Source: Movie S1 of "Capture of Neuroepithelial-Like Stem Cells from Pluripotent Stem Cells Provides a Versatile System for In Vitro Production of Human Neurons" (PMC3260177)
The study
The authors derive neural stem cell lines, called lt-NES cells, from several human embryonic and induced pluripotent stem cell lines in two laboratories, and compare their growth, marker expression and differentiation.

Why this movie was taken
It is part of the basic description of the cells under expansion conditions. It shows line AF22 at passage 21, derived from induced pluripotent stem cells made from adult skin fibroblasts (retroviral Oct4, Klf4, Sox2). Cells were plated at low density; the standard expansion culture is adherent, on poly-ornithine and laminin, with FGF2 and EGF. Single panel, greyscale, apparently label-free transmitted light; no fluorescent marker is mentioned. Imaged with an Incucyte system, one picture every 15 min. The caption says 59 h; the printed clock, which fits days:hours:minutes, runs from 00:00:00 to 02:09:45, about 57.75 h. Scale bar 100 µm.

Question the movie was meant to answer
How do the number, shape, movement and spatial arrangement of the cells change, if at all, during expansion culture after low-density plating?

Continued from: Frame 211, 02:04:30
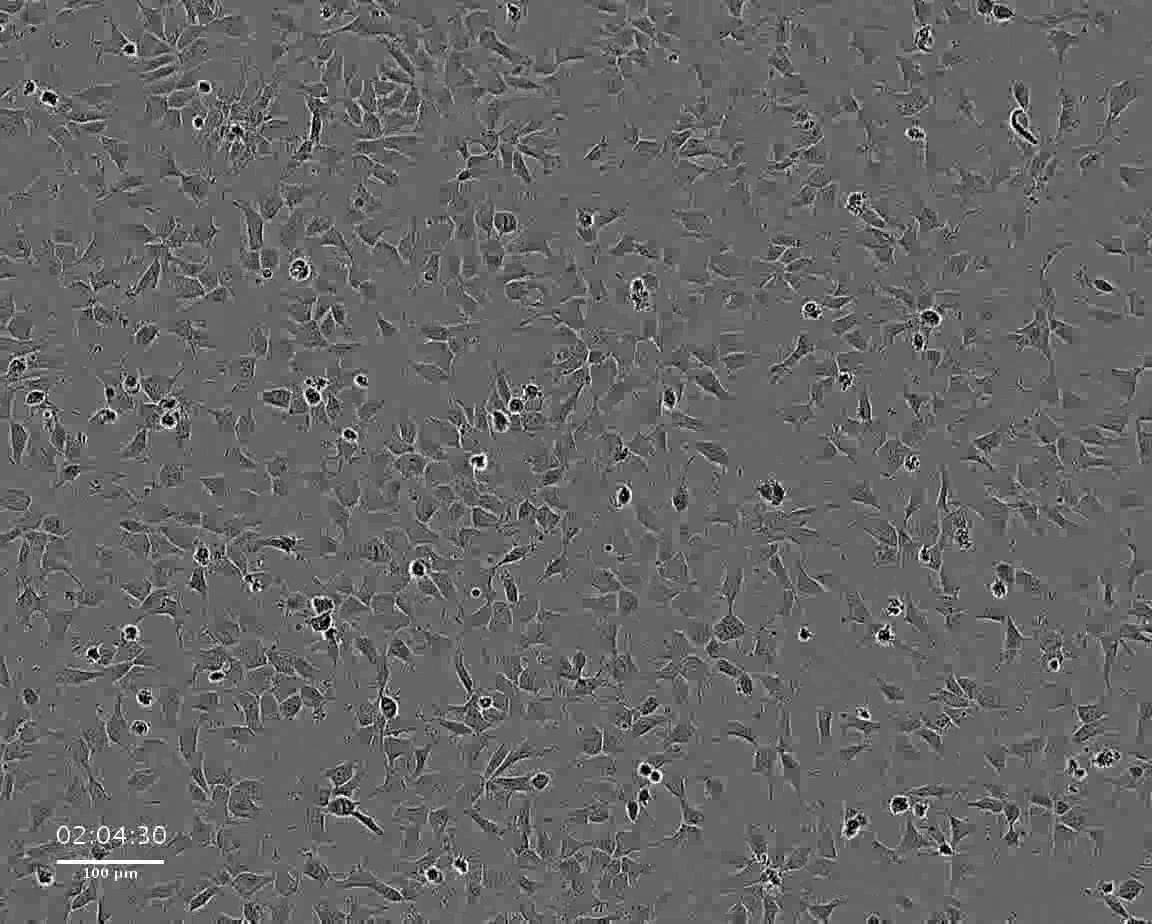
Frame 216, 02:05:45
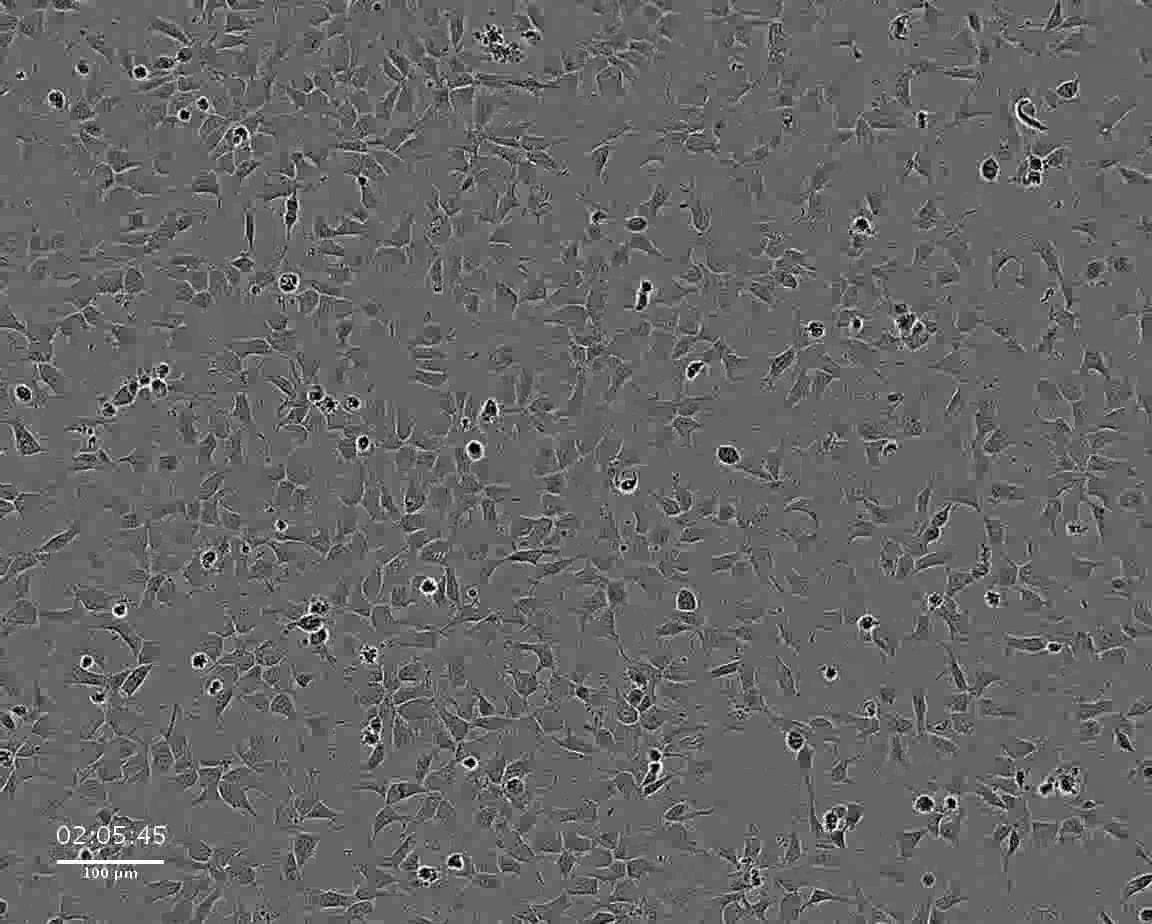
The cells are still cycling, and completed divisions stand out against rounded neighbours that stay arrested. Just right of mid-field, a cell rounded by 02:04:45, was a tight pair at 02:05:00 and was flattening by 02:05:15, so its cleavage and re-adhesion were quick. Several other smooth round cells have appeared nearby and may be entering mitosis. In the lower left, a dark round cell at 02:05:30 has become a knobbly stack; it may be cleaving with a blebbing cortex, or dying.

The two bright round cells near mid-field remain undivided, and the stacked bodies low in the centre have not re-spread, which strengthens the case for death or failed adhesion. A cluster of small granules now at the upper edge is probably apoptotic fragments.

The upper-left cells have largely lost their radial arrangement although the body at its centre remains, so a persistent centre does not by itself hold neighbours. In the lower left, a compact group of bright bodies stays put while surrounding cells rearrange. Crawling cells have also opened a bare patch right of the lower centre, so density is still uneven.

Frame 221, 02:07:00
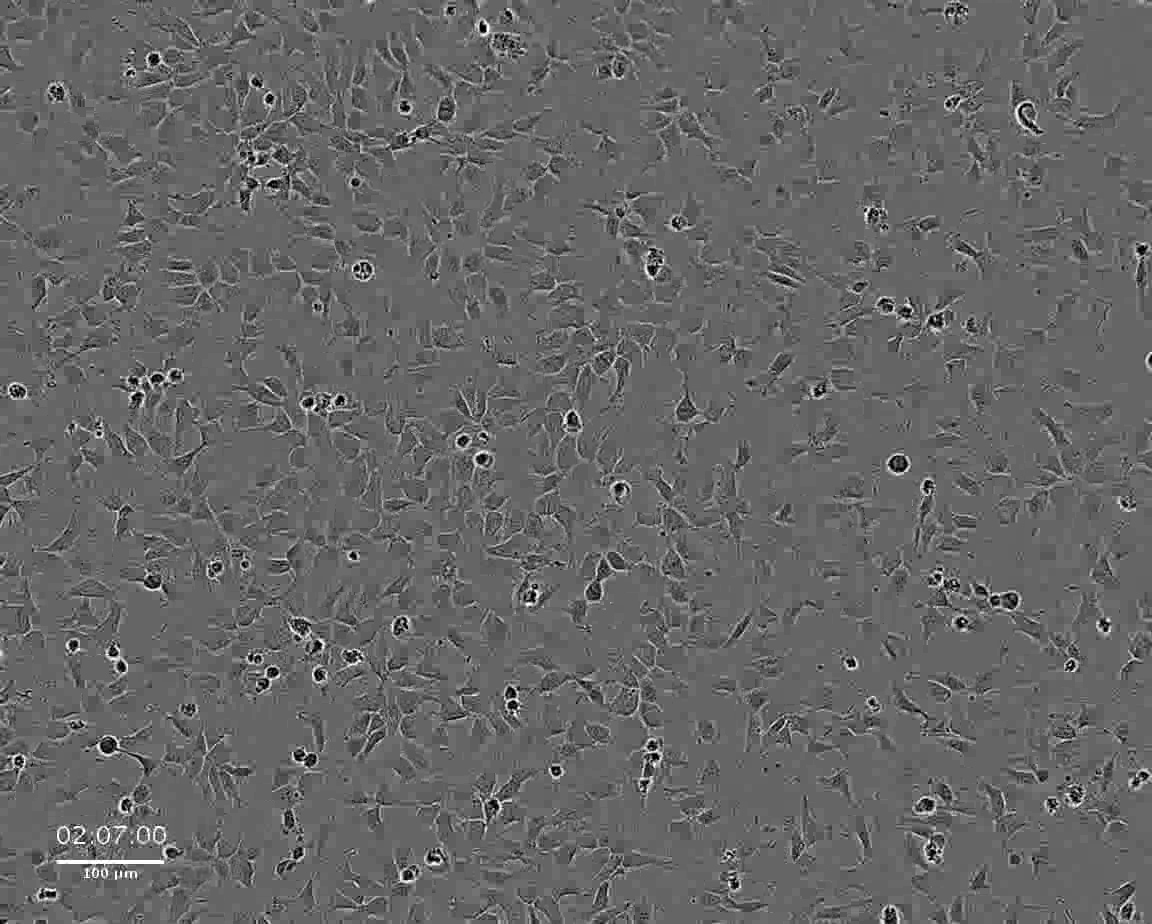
The cells are still entering division while radial groups form with and without bodies at their centres. Just below the lower-left hub, elongated cells met tip to tip at 02:06:00 with nothing bright at the junction, then loosened by 02:06:45. A second such star has since gathered nearer the lower-left corner, probably drawn in by tip adhesion and actomyosin tension.

Beside it, a flat, elongated cell became a smooth sphere by 02:06:45 yet still keeps a process attached to the laminin or a neighbour, so mitotic rounding, if that is what this is, need not sever every contact. Another large smooth cell, right of mid-field, rounded within about 15 minutes. The tight round pair below the hub may not be sisters: two spindle bodies joined by a thin strand lay there just before.

A lumpy round body in the upper left never cleaved, then shifted about 65 µm in 15 minutes, far faster than its neighbours crawl, so it is probably dying and poorly anchored. Density shows no clear change.

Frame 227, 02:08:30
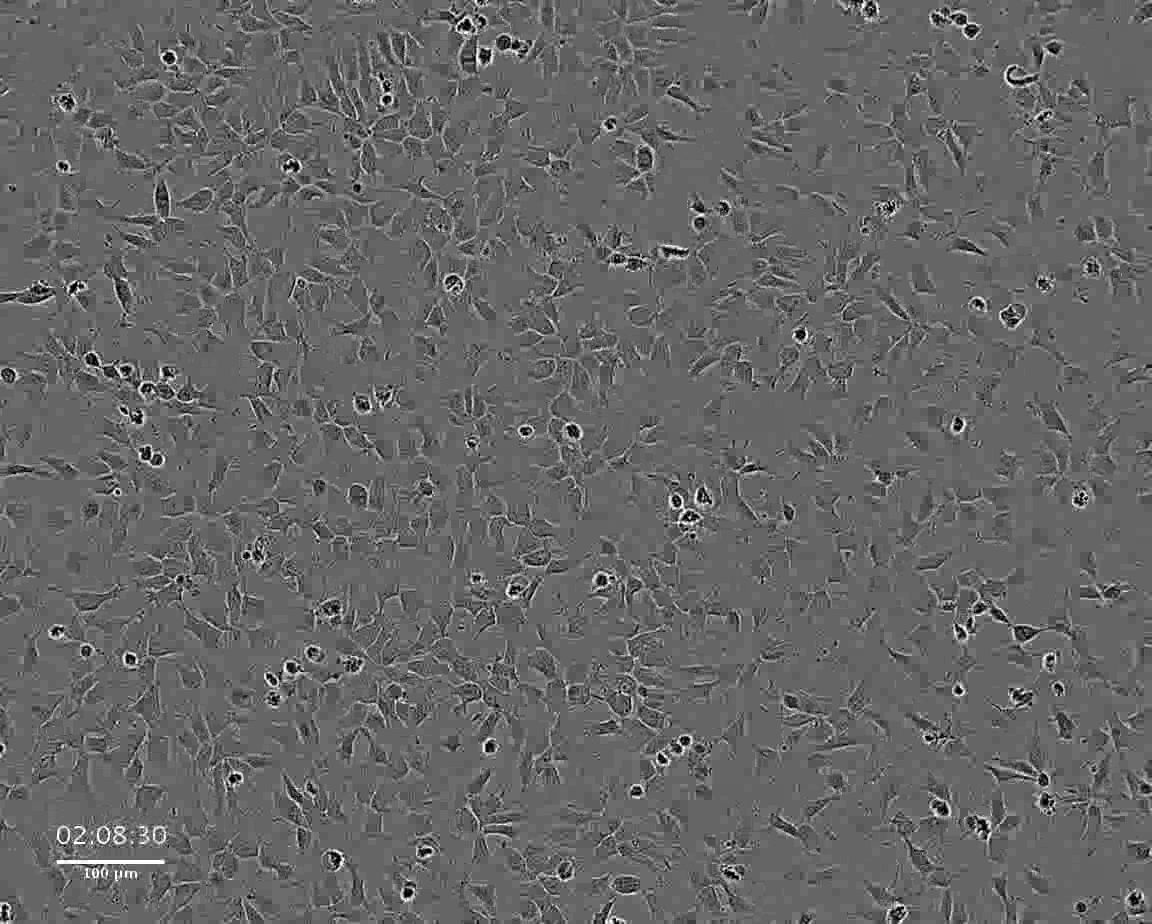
The cells are still dividing quickly, and a small burst of divisions right of mid-field has resolved without leaving a round colony. Several large, smooth cells stood there at 02:07:30, tight pairs appeared by 02:07:45 to 02:08:00, and mostly flat cells lie there now. Just left of mid-field, another cell rounded by 02:07:30, was a pair 15 minutes later and was flattening by 02:08:00. Near the lower-left corner, the sphere that had kept a process attached was a side-by-side pair at 02:07:15 and had flattened by 02:07:30, so it was in mitosis and a cell can divide here without severing every contact. The daughters probably rebuild integrin adhesions and crawl apart, so division feeds a spread sheet rather than compact clumps.

The lumpy body in the upper left jumped again, about 80 µm in 30 minutes, then stayed still and undivided; this fits loose anchorage and probable death. The stacked bodies low in the centre have also spread apart without flattening.

In the upper left, elongated cells line up side by side and taper toward a common edge throughout, while a fan near the lower centre lasted barely 15 minutes. Tip adhesion therefore remains dynamic, and apical polarity is still unproven.

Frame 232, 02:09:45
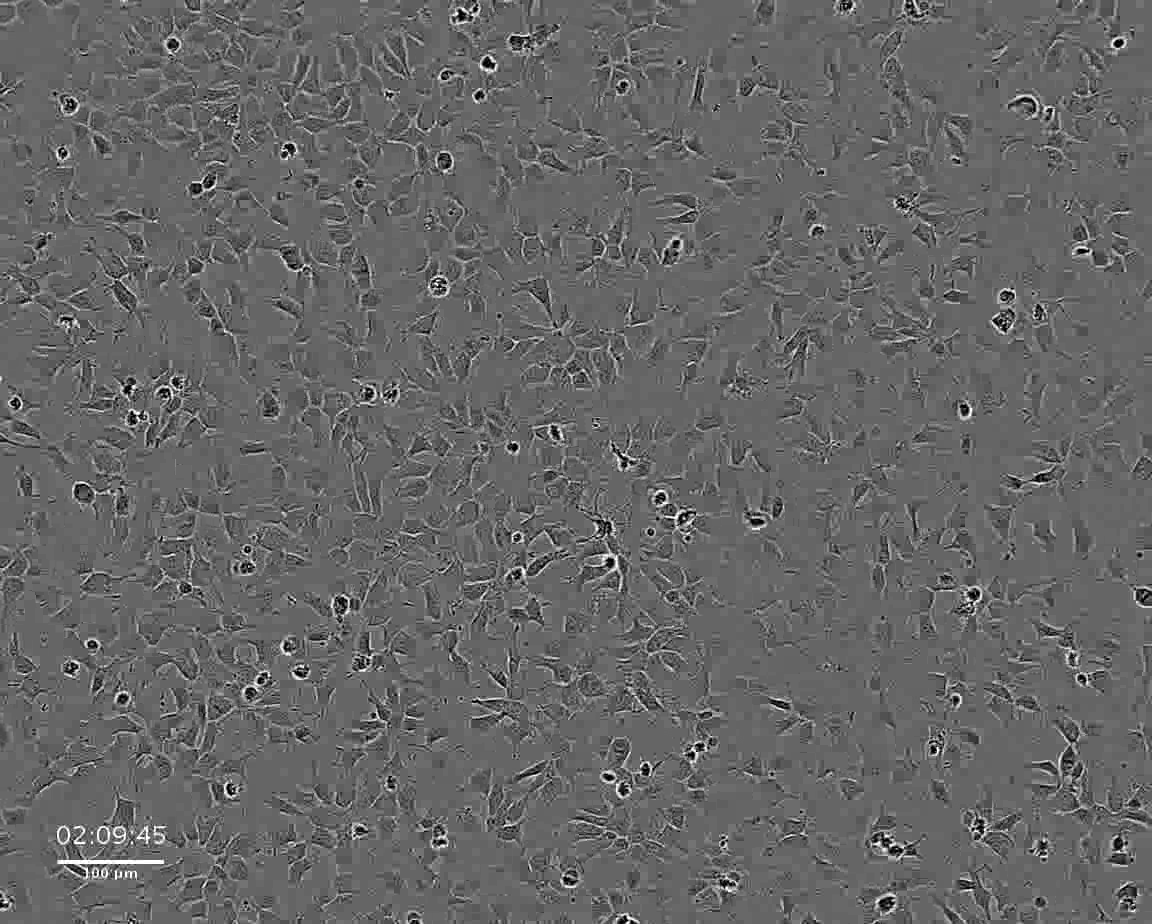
The cells end the film still dividing, with daughters quickly rejoining a spread, motile population. Left of the lower centre, the smooth rounded cell at 02:08:30 was a tight pair 15 minutes later and had flattened by 02:09:00, so cleavage and integrin re-adhesion can take about half an hour.

Other rounded cells do not follow this course. The lumpy body that jumped earlier, now resting left of the upper centre with a patterned interior, stays round and undivided, more than five hours after it was already rounded, so it is probably dying rather than delayed in mitosis. Just below mid-field, elongated cells gather around a persistently bright cell, while a nearby knobbly body puts out spiky branches, either failing to re-spread or degenerating. Above them, tapering cells meet with no bright body at their junction, again suggesting tip adhesion alone can draw a group together.

Compared with the sparse start, cells now cover roughly 70% of the laminin instead of about a quarter, more on the left than the right. Proliferation has therefore probably outpaced the losses, even though short intervals showed no clear gain. Radial groups recur but mostly remodel, and rosette polarity remains unproven without apical markers.

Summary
These human neural stem cells grip laminin, probably through integrins, and divide in FGF2 and EGF while adhesion and crawling compete to arrange them. At 00:00:00 they are sparse, as spread polygons, small islands and knobbly cells; most of the latter flatten within half an hour, so they were recovering from dissociation. By 00:03:00 the cells have become motile spindles and triangles and the islands have loosened. Tapering cells then meet tip to tip in stars and fans, probably through cadherin contacts and actomyosin tension. Many groups last from minutes to a few hours, but some persist: one granular hub in the lower left kept its place for over 40 hours (about 00:03:00 to 02:03:30) while its arms changed, and a star with no body at its centre held for about 17 hours (00:01:00 to 00:17:45). One fan travelled roughly 100 µm (01:03:45 to 01:11:00). Cells round, split and re-flatten in about 30 to 60 minutes, repeatedly so at the edge of the long-lived hub (00:16:00, 01:07:15, 01:10:00), where daughters stay close. Some rounded cells never divide and are probably dying. By 02:09:45 cells cover about 70% of the laminin, unevenly.

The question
The movie answers it partly. Number is clear in direction: from about 200 cells, the cell-covered area rises from about a quarter at 00:00:00 to a third at 01:03:45, over half at 01:22:00 and about 70% at 02:09:45, roughly threefold, and observed divisions (00:04:30 to 00:05:15; 02:08:30 to 02:09:00) explain much of it. Cells are too crowded late on for a reliable count, and migration and losses prevent a doubling time. Shape changes early, from broad polygons to smaller elongated or tapering cells, with rounding at division. Cells crawl throughout. Arrangement goes from scattered islands to a denser, patchy layer with recurring radial groups, most transient but a few lasting many hours (00:20:30, 01:20:15 to 01:23:30). Whether these are polarised rosettes, or the cells remain neural stem cells, cannot be judged without markers.

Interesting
1. Radial groups differ greatly in lifetime: many dissolve within hours, while a few last most of a day or longer, sometimes with no visible body at the centre. Traction may outpull young junctions, making stars precursors of stable rosettes. I am confident of the range of lifetimes, unsure of the cause. Live N-cadherin and ZO-1 reporters, with N-cadherin blockade or myosin inhibition, would test it.

2. The longest-lived hub is both a site of repeated division and a place where bodies that stay rounded collect. Progenitors may divide at an apical-like centre, and neighbours might adhere to or engulf dying cells, or debris may simply be trapped. I am confident of several divisions at this hub, but whether they are more frequent there needs comparison with random positions. Live ZO-1 and caspase reporters with histone tracking would separate these.

3. Some smooth rounded cells flatten as daughters within 15 to 30 minutes of cleavage, whereas others stay round for hours without dividing. This could mean mitotic arrest, poor adhesion or death, with genome instability one possibility. The difference in timing is well supported, its cause a guess. Histone and caspase reporters with single-cell tracking, at varied laminin densities, would distinguish them.

